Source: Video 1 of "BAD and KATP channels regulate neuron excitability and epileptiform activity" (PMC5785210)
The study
The authors use acute mouse brain slices containing the entorhinal cortex and hippocampus to test how the protein BAD, which affects cell fuel use, and ATP-sensitive potassium channels bear on the activity of single neurons and of the network.

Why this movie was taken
It is an example of the slice imaging assay. The slice expresses the calcium sensor GCaMP6f, delivered by AAV injected at postnatal day 1-2 (grey levels; brighter when calcium rises), and is bathed in 2.5 µM picrotoxin, a GABA-A receptor antagonist. Single panel, widefield epifluorescence, 4X objective, dual-perfusion chamber at 34°C. The methods give 10 frames per second; the printed clock runs from 0.0 to 18.5 s. No scale bar is visible. A slice anchor was laid on each slice. Regions are not labelled in the frames. The caption does not give genotype or age; the text suggests wild type, and this dose was used on juvenile slices (13-19 days), but both are unsure.

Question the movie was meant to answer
In the presence of picrotoxin, does the calcium signal in the slice change over time, and if so where and in what pattern?

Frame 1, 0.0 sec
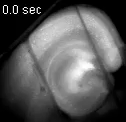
The slice holds two linked circuits: the hippocampal formation, curled in the centre, and a band of cortex wrapped around it that probably includes entorhinal cortex. In other work, entorhinal neurons excite the dentate gyrus and hippocampal fields, which pass activity through CA3 and CA1 and back to entorhinal cortex. Pyramidal cells also excite one another, and GABAergic interneurons normally keep that recurrent excitation brief and local. Picrotoxin blocks the GABA-A chloride channels that provide fast inhibition, so a small group of co-firing cells might recruit its neighbours. Spiking opens voltage-gated calcium channels, and GCaMP6f reports the resulting calcium rise, here pooled over many cell bodies and their processes.

At this moment the cortex shows a fairly even glow speckled with bright points, probably well-labelled cell bodies, and no sharp-edged front of raised calcium. The hippocampus is brightest in a curved inner zone, probably around the dentate gyrus and CA3, inside a thin arc that may be the CA1 cell layer. One frame cannot separate high calcium from dense sensor expression or packed tissue, so this pattern is best taken as a provisional baseline. The straight dark bands are anchor threads, not silent tissue.

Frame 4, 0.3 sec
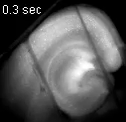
The network stays quiet at this scale: no region of cortex or hippocampus shows a sustained calcium rise, and no front begins to spread. The cortical band keeps its even glow, and the inner hippocampal zone keeps the same shape and relative brightness. Only the hippocampal tissue around the open end of the curl brightens very faintly at 0.3 s. The change is small and confined to one frame, but it exceeds the usual frame-to-frame flicker, so a few cells there may have started to fire. The loss of some fine cortical speckle looks like video compression, so it should not be read as cells falling silent.

Population GCaMP6f signals rise in about 40 ms during epileptiform spikes in other hippocampal slices (PMC6593119), so a large synchronous discharge before this frame would show. Blocking GABA-A inhibition therefore does not keep the whole tissue firing together. It probably leaves the recurrent excitatory circuit poised, waiting for enough cells to fire at once. Scattered spiking in single cells could still be going on, lost in the pooled widefield signal. The steady hippocampal glow fits dense sensor expression, but 0.3 s is too short to rule out sustained high calcium.

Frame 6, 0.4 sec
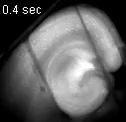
The disinhibited hippocampus fires its first synchronous burst. Within about one 0.1 s frame, calcium rises across the formerly dim part of the hippocampus farthest from the cortical band, from its outer margin into the inner curl and along the adjoining end of the thin arc. The cortex barely changes, so this is local activity, not a change in illumination.

The active territory probably centres on CA3, with part of CA1 joining. The dim wedge that stays darker beside the curl may be the dentate granule layer, so I would now place CA3 mainly in the newly active region rather than in the steadily bright zone. In other disinhibited slices, CA3 pyramidal cells recruit one another through recurrent glutamatergic synapses and drive CA1 through Schaffer collaterals within tens of milliseconds. That would explain the near-simultaneous rise. The faint glow near the open end of the curl at 0.3 s hints at a start on the hilar side of CA3, but one weak frame at this rate does not resolve the origin or direction. In mouse slices in low magnesium, short hippocampal discharges start in CA3a and run both ways, to CA3c and to CA1 (PMC3960561), so a hilar-side start would differ from that. The diffuse glow suggests that dendrites and axons contribute alongside cell bodies.

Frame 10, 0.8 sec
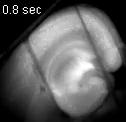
The burst ends within about 0.3 s and the hippocampus starts to recover. Calcium reaches its highest level at 0.5 s almost everywhere in the territory. In that second frame it gains most near the slice margin, where the thin arc meets the active territory, probably around the CA3-CA1 border. CA3 and this border peak together, so there is no visible relay from one to the other; cells at the border may simply fire longer or harder. By 0.6 s the signal is fading broadly, and by 0.8 s the middle of the territory has lost nearly two-thirds of its rise. The border still holds most of its own, and so does the patch inside the curl, perhaps the hilar end of CA3.

The decline reflects spiking stopping, calcium being pumped out or buffered, and GCaMP6f releasing calcium, so it outlasts the discharge itself. With GABA-A receptors blocked, termination probably relies on calcium-activated potassium currents, glutamate vesicle depletion and GABA-B inhibition, which picrotoxin spares.

The cortex does not follow, so this burst stays within the hippocampus. The end of the bright inner zone next to the burst territory rises and falls with it, so fibres or dendrites there probably take part. The end nearest the cortical limb hardly changes, and the core is too close to the display maximum to judge.

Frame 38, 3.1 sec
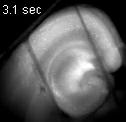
The hippocampus spends these two seconds recovering, with no second burst, and its calcium falls along a slow tail after the rapid early drop. The formerly active CA3-centred territory keeps darkening, most clearly in the first second or so. The glow at the probable CA3-CA1 border shrinks to a narrow band along the cell layer, and the small patch inside the curl, perhaps the hilar end of CA3, fades more gradually. The middle of the territory was therefore still above baseline at 0.8 s, not fully recovered.

GCaMP6f usually decays within a few hundred milliseconds after brief spiking, so a tail this long suggests residual calcium still being pumped out or released from mitochondria, although weak, unsynchronised firing could also sustain it. The silence fits a refractory network, probably held by lingering potassium currents and incompletely refilled glutamate vesicle pools. The part of the bright inner zone beside CA3 fades along with the burst territory. The cortex and the rest of that zone stay nearly steady, so the cortex has still not joined.

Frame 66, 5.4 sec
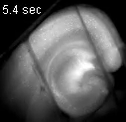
The hippocampus remains between bursts, about five seconds after the first discharge, and is finishing its recovery. The last glow along the cell layer near the probable CA3-CA1 border dims a little more, and the small patch inside the curl, perhaps the hilar end of CA3, loses its distinct outline. Both fade gradually with no new rise, which fits slow calcium clearance better than renewed firing.

The cause of the silence may be shifting. GABA-B inhibition typically fades within about a second, so it probably no longer restrains the network. Slow potassium currents and vesicle refilling can last for seconds, but CA3 may by now be partly excitable again and simply waiting for enough cells to fire together. Calcium imaging alone cannot separate these states.

The cortex keeps its even glow, and its bright points hold their places without any coordinated change, so it still shows no population burst. Sparse spiking could go undetected.

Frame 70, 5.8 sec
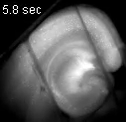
The slice is still between bursts, with no clear population discharge anywhere. The hippocampus shows no second calcium rise: the CA3-centred territory stays dim, and the slow fall at the probable CA3-CA1 border has levelled off. That border and the hilar patch still keep about a sixth to a fifth of the rise they gained in the first burst, so their recovery is not quite complete, while the middle of CA3 is nearly back to its starting level.

The interval since the first burst is now over five seconds, which fits a network that is either still partly refractory or excitable but not yet recruited. The cortex holds its level, both in the limb beside the hippocampus and in the rest of the band, so no group of cortical cells is visibly building toward a discharge. Sparse firing below the detection of the pooled signal could still be going on in both circuits.

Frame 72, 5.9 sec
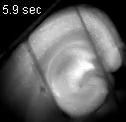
The hippocampus fires its second synchronous burst, about 5.5 s after the first, so the network had become excitable again. Within one 0.1 s frame, calcium rises through nearly the same CA3-centred territory, from the outer margin into the curl. The middle of CA3 gains at least as much as the cell layer at the probable CA3-CA1 border, which looks brighter mainly because it started brighter. The tissue between the arc and the bright inner zone, probably CA1 dendritic layers, also brightens, most strongly close to CA3 and progressively less along the arc toward the cortex.

This repetition suggests that the same recurrent CA3 circuit discharges again whenever enough cells fire together after recovery, with Schaffer collaterals probably recruiting the nearest part of CA1. The rise is too fast to show where it began, and this time no faint change precedes it.

The cortex does not brighten with it, and nothing here suggests that cortex triggered this burst. The end of the bright inner zone beside CA3 brightens with the burst, perhaps from active fibres or scattered light, while its core is near the display maximum and cannot be judged.

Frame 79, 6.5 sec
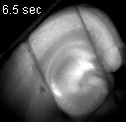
The second burst is ending, and the hippocampus separates into fast and slow compartments as it did after the first. Calcium peaks together across the territory at about 6.0 s. The CA3-centred territory then loses about three-quarters of its rise by 6.5 s, fastest over the first 0.3 s, while the probable CA3-CA1 border and the patch inside the curl, perhaps the hilar end of CA3, hold nearly level. After the first burst both had already lost a fifth or more by this stage, so they now sustain their signal more strongly.

The diffuse glow, probably from dendrites and axons, falls first. A thin line then emerges, continuing from the border patch into the curl, and probably marks the CA3 pyramidal layer. Cell bodies, with less membrane per volume, typically clear calcium more slowly than fine processes. Slow clearance alone should still give a decline, so the plateau suggests that some cells in these two patches keep firing after the main burst, although a saturated sensor could also flatten the signal.

The cortex still does not join. A similar pattern in two bursts suggests that circuit wiring and local excitability, more than chance, set where calcium lingers.

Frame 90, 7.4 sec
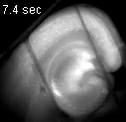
The cortex begins its first clear population discharge of the movie, while the hippocampus is still recovering. A small spot in the inner part of the cortical limb beside the hippocampus brightens faintly at 7.1 s. By 7.2 s calcium rises through that inner part, probably deep layers of entorhinal or neighbouring cortex. It then spreads both outward toward the pial surface and along the band: the limb and the nearest part of the band are rising by 7.3 s, and most of the band by 7.4 s, with the outer margin lagging. This spread probably reflects recurrent excitation between layers and between neighbouring columns. In some other in vitro models, epileptiform discharges start in entorhinal layer V (PMC5491848), which fits a deep start here. The glow blurs the bright cell bodies, so dendrites and axons probably dominate it.

The end of the inner bright zone nearest this limb starts to rise at 7.2-7.3 s, almost with the deep cortex. It may be subiculum, or dentate dendrites receiving perforant-path input, so my dentate/CA3 label for the whole zone is less secure.

CA3 does not reignite, perhaps because it is refractory. The cortical rise follows the hippocampal burst by 1.2-1.3 s, far too long for direct synaptic relay, so the cortex probably started independently or was recruited slowly.

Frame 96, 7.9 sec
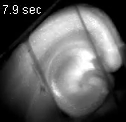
The cortex keeps discharging, and its calcium is still climbing about 0.7 s after the rise began. The middle and outer parts of the limb beside the hippocampus now gain the most and form a bright strip along its length, while the deep part, which led at the start, gains more slowly. Activity is therefore still building toward the pial surface. The rest of the band rises less. The hippocampal bursts peaked within about 0.2 s, and GCaMP6f normally responds faster than this, so cortical neurons are probably still firing, adding calcium faster than they clear it. NMDA receptor currents and repeated recurrent excitation could sustain this, as in seizure-like discharges in other disinhibited slices; in entorhinal layer V cells without GABA-A inhibition, blocking NMDA receptors halves the length of evoked bursts (PMC5491848). It is too early to call this one seizure-like.

Along its length the strip strengthens almost together, so by now recruitment is mainly between layers rather than a front travelling along the limb.

The inner bright zone nearest the limb also brightens and widens, consistent with subiculum joining or entorhinal input arriving, though display saturation hides its core. CA3 does not reignite, and the CA3-CA1 border keeps fading slowly, so cortical drive has not yet triggered a third hippocampal burst.

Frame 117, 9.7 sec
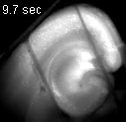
The cortex sustains its discharge for more than two seconds, and over most of its depth calcium keeps accumulating or holds high rather than falling as it did after each brief hippocampal burst. The limb beside the hippocampus becomes a nearly saturated strip, its tip follows only slightly behind, and the rest of the band brightens in parallel. The cortex farthest along the band, across the anchor thread, gains a small rise by about 8.2 s, so recruitment may reach that far, although scattered light could contribute. The climb slows after about 8.9 s. Repeated firing probably outpaces calcium clearance, maintained by recurrent glutamate release and perhaps by extracellular potassium buildup. This strengthens the seizure-like reading, although slow clearance may contribute.

The layers now part company. The deep limb, which rose first, peaks at about 8.4-8.9 s and then recedes, while the outer layers climb until about 9.6 s. The inner bright zone nearest the limb peaks at about 8.3 s and loses over a quarter of its rise by 9.7 s. Deep cortex and this zone, perhaps subiculum, may therefore fire together early and quieten first. The zone's extra signal is not simply light scattered from the brighter strip. Grain re-emerges over the glow, perhaps cell bodies loading with calcium, though compression adds texture too.

The CA3-CA1 border and hilar patch continue fading, so nearly four seconds after its second burst CA3 has still not reignited.

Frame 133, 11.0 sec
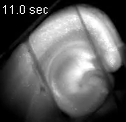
The cortical discharge passes its peak, and no new cortex joins. The limb's near-saturated strip narrows and its grain shows through again by 11.0 s, so its neurons are probably firing less and calcium clearance is starting to win. Potassium currents, vesicle depletion or sodium channel inactivation could each weaken the firing. The deep part of the limb has already lost about half of its rise, while the middle and outer limb and the middle of the band have lost only about a tenth to a fifth. The cortex farthest along the band holds its small signal or slips slightly, so recruitment along the band has stopped.

The discharge is probably not over after nearly four seconds, although slow clearance alone could hold much of this signal. The inner bright zone keeps shrinking, alongside the deep cortex rather than the outer strip.

Calcium at the CA3-CA1 border and hilar patch declines until 10.9 s. At 11.0 s the CA3 territory brightens faintly across its whole width, by less than a tenth of the earlier burst rises but well above the usual flicker. CA3 cells have therefore probably just begun to fire together, about five seconds after their second burst.

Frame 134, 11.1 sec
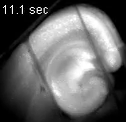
The hippocampus fires its third synchronous burst. Within 0.1 s of the faint first rise, calcium climbs through the same CA3-centred territory, from the slice margin into the curl, with about equal gains in the middle of CA3 and along the cell layer at the probable CA3-CA1 border. The neighbouring dendritic layers and the lower part of the inner bright zone also brighten. The faint rise at 11.0 s already covered most of the CA3 territory, so the cells were recruited almost together and the starting point remains unresolved.

The burst comes 5.2 s after the second, close to the earlier 5.5 s interval, even though the cortex has been discharging for almost four seconds. This suggests that CA3's own recovery, probably through fading potassium currents and vesicle refilling, largely sets the timing. Entorhinal input could have advanced it slightly, but two intervals cannot show that. CA3's failure to reignite earlier therefore probably reflected refractoriness more than absent cortical drive.

The cortex stays high without a matching jump, so hippocampal output does not visibly boost its discharge in this frame, although near-saturation in the limb could hide a small rise.

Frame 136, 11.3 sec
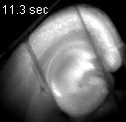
The third hippocampal burst is already ending in CA3 and in the neighbouring CA1 tissue. The CA3 territory between the slice margin and the curl loses about half of its rise within 0.2 s, so CA3 firing has probably stopped and its fine processes are clearing calcium. The arc and the dendritic tissue beside it fade over the same frames, losing about a third of their rise. CA1 therefore shows no delayed discharge: whatever CA3 drove through Schaffer collaterals was brief, and it started and ended within the time this frame rate can separate.

Two patches do not follow. The lower part of the probable CA3-CA1 border holds nearly its full signal along the cell layer, standing out because the tissue around it dims. The patch inside the curl, perhaps hilar CA3, gains a little more and then holds. Some cells there may keep firing, or handle calcium more slowly, repeating the second burst's pattern.

A fairly abrupt edge now separates the dimming CA3 territory from the brighter tissue, suggesting a subfield boundary.

The cortex stays high without a clear step, so this burst neither visibly strengthens nor stops its discharge.

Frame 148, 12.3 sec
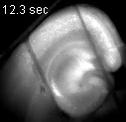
The hippocampus recovers from its third burst, and for the third time calcium leaves its compartments at different rates. The CA3 territory between the slice margin and the curl loses most of its diffuse glow by about 11.8 s, then dims more slowly. The probable CA3-CA1 border patch stays bright but narrows to the cell layer, and a fainter streak runs from it into CA3 near the outer margin. The streak probably marks pyramidal cell bodies, with the darker tissue inside it being dendritic layers that clear calcium faster. The hilar patch fades only slightly. The probable CA1 dendritic layers also dim, so any CA1 discharge has probably ended.

The cortex remains high, about five seconds into its discharge, but its limb beside the hippocampus continues to soften. Bright grain stands out there and in the middle band, perhaps because cell bodies retain calcium as the surrounding processes quieten, although compression adds texture. The decline is gradual, so cortical firing is probably weakening rather than stopping abruptly, and the hippocampal burst did not visibly reset it.

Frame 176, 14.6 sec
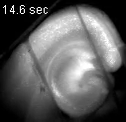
Both circuits wind down, with no new population burst. The cortical discharge keeps weakening about seven seconds after it began: the limb beside the hippocampus dims from a nearly solid strip to bright grain over a softer glow, and the middle band fades with it. The decline has no abrupt step, so calcium clearance is probably outpacing whatever firing remains. The deep part of the limb has lost nearly three-quarters of its rise, while the middle and outer limb keep roughly half, so the layers that led the discharge are also the first to recover. Calcium-activated potassium currents and vesicle depletion could restrain the neurons; KATP channels, which open when ATP falls, might add to this after such costly activity, but the movie cannot test that. The cortex farthest along the band loses its small signal too.

In the hippocampus, the patch at the probable CA3-CA1 border breaks into a speckled line, which supports slow calcium clearance from pyramidal cell bodies. The hilar patch also fades gradually. At 3.5 s after its third burst, CA3 has not reignited, as expected from its earlier intervals of 5.2-5.5 s.

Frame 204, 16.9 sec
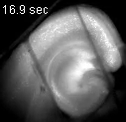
The slice keeps recovering, and the hippocampus waits slightly longer than before for its next burst. Until 16.8 s the CA3 territory stays dim, and the probable CA3-CA1 border line and hilar patch dim further. At 16.9 s calcium rises faintly through the CA3 territory, by about a tenth of the earlier burst rises and well above the usual flicker. The whole width brightens at once, the middle most, so CA3 cells have probably just begun to recruit one another.

This comes 5.8 s after the third burst, against 5.2-5.5 s before. Recovery therefore probably sets a minimum wait rather than an exact clock. CA3 may have been excitable but waiting for enough cells to fire together, or slower to recover after repeated discharges; fading cortical drive could also contribute, but one longer interval cannot separate these.

The cortical limb loses more diffuse glow, gradually and without a new rise, while bright points hold their places in a narrowing strip that probably marks a layer of densely labelled cell bodies. This fits processes clearing calcium ahead of somata after firing has largely stopped, although sparse firing could prolong the tail. The middle band fades at about the same relative pace.

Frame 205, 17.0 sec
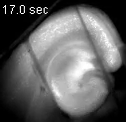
The hippocampus fires its fourth synchronous burst. Within 0.1 s of the faint first rise, calcium climbs through the familiar CA3-centred territory, from the slice margin into the curl. The middle of CA3 and the probable CA3-CA1 border gain about equally, and at the border the fading speckled line becomes a bright solid strip. Dendrites and axons probably supply the diffuse glow between the strip and the inner bright zone. Probable CA1 tissue brightens less and less farther along the arc and hardly at all near its cortical end, and a wedge inside it stays dim, so CA1 recruitment looks graded, or still incomplete in this frame. The starting point is again unresolved.

This burst follows the third by 5.9 s, after intervals of 5.5 and 5.2 s, so the timing varies only modestly. CA3 probably recovers within about five seconds, then waits briefly for enough cells to co-fire. Its calcium rise is about a quarter smaller than in the first burst, which could mean incomplete recovery, although the frame rate may clip so brief a peak. The cortex shows no matching rise while its own discharge subsides, and comparable hippocampal intervals before, during and after that discharge's peak suggest that CA3 largely paces itself.

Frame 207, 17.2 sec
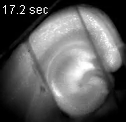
The fourth hippocampal burst is already ending in CA3, only 0.2 s after it appeared. Calcium falls steadily across the territory between the slice margin and the curl, losing more than half of its rise, so synchronous firing there has probably stopped and fine dendrites and axons are clearing their load. The lower part of the probable CA3-CA1 border holds its signal while its upper part fades, so the strip sharpens along the cell layer. The hilar patch gains slightly and stands out again, as after the earlier bursts.

The dim wedge inside the CA1 arc does not fill in, and the arc and the tissue between it and the border strip darken together with CA3. This favours limited, graded CA1 recruitment over the delayed spread I left open at 17.0 s, although weak or brief firing there could be missed. The adjoining end of the inner bright zone also starts to fade, so fibres or dendrites there probably stop with the burst; its saturated core hides the full response.

The cortex shows no matching rise, so this burst still appears confined to the hippocampal formation.

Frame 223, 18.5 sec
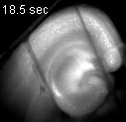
The hippocampus recovers from its fourth burst in the familiar order. The CA3 territory between the slice margin and the curl loses most of its diffuse glow by about 17.8 s, then dims slowly, fitting quick clearance from fine processes followed by a residual calcium tail. The probable CA3-CA1 border strip narrows to the cell layer as it slowly fades, while the hilar patch stays almost level for the whole second and a half. A plateau that long fits some continued firing there, or very slow calcium handling. The bright inner zone's lower end dims modestly, so part of its signal did follow the burst.

The cortex keeps fading slowly. By 1.5 s after this burst it has not reignited, nor did it follow the first burst, so its start 1.2-1.3 s after the second was probably not simple triggering. Cortical refractoriness could hide such a link now, however.

Under picrotoxin, then, this slice shows two patterns: brief hippocampal bursts every 5.2-5.9 s, probably paced within CA3, and one cortical discharge lasting several seconds. Its recurrence, and any role for BAD or KATP channels, cannot be judged here.

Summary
This disinhibited slice behaves as two excitable circuits with different rhythms. Pyramidal cells in each probably recruit one another through recurrent glutamatergic synapses, while picrotoxin blocks GABA-A inhibition. The hippocampus fires brief bursts at 0.4, 5.9, 11.1 and 17.0 s; in three of them a faint rise shows one frame earlier. Each time, calcium rises within 0.1-0.2 s across a probable CA3-centred territory, weakens along the CA1 arc, and fades in CA3 within a few tenths of a second. It lingers at the probable CA3-CA1 border and in the hilar patch, which hold nearly level for about a second after the later bursts. Slow potassium currents and vesicle refilling probably set the minimum wait between bursts.

The cortex stays near baseline until 7.1-7.2 s, then discharges for seconds. Calcium rises first in the inner, probably deep, part of the limb beside the hippocampus, then spreads outward toward the pia and along the band within about 0.3 s. Deep cortex peaks at about 8.4-8.9 s and recedes, while the outer layers peak at about 9-10 s and decline slowly, leaving raised signal in grain, probably cell bodies, at 18.5 s. Recovery is incomplete when the movie ends, and much of the late signal may be slow calcium clearance rather than firing.

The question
Yes: calcium changes over time in two regional patterns. The hippocampal formation shows four brief, similar bursts 5.2-5.9 s apart (frames at 0.4, 5.9, 11.1 and 17.0 s). The cortex shows one slow, seizure-like rise and decline; compare 5.4, 7.3, 7.9, 9.7, 12.3 and 18.5 s. The pairing resembles mouse slices in low magnesium, where hippocampal discharges of about 0.2 s recur every four seconds or so and longer discharges start in entorhinal cortex (PMC3960561).

The movie answers where and in what pattern clearly at regional scale, but only partly overall. Region names are inferred from anatomy, burst origins are faster than the frame rate, and saturation hides part of the inner bright zone and the cortical limb. One cortical event cannot show recurrence. Without a recording before picrotoxin, the movie cannot show that the drug caused these patterns.

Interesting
1. Hippocampal intervals barely change during the cortical discharge, and no burst visibly resets it. CA3 may pace itself, with weak coupling to cortex. Moderately sure, from three intervals. Test: cut the entorhinal-hippocampal connection or silence CA3 during longer recordings.

2. The probable CA3-CA1 border and the hilar patch hold their calcium after CA3 has dimmed, with a plateau of about a second after bursts two to four (at the hilar patch, more than a second after the fourth). CA2 or distal CA3 cells and hilar-end CA3 cells might keep firing or clear calcium differently; sensor saturation, strong expression and dense somata could also explain it. The pattern is secure, the cause uncertain. Test: stain for PCP4 or RGS14, measure ΔF/F, and patch these cells while imaging.

3. The cortical discharge starts deep, and deep cortex and the inner bright zone nearest the limb rise almost together (7.2-7.3 s) and recede early, while the outer cortex is still climbing to about 9.6 s. Deep entorhinal layers, perhaps with subiculum, may start the event and superficial layers prolong it. The order in the cortex is fairly secure; the identity of the zone is low confidence, because of saturation and unlabelled anatomy. Test: lower exposure, laminar field recordings, and a cut between subiculum and entorhinal cortex.

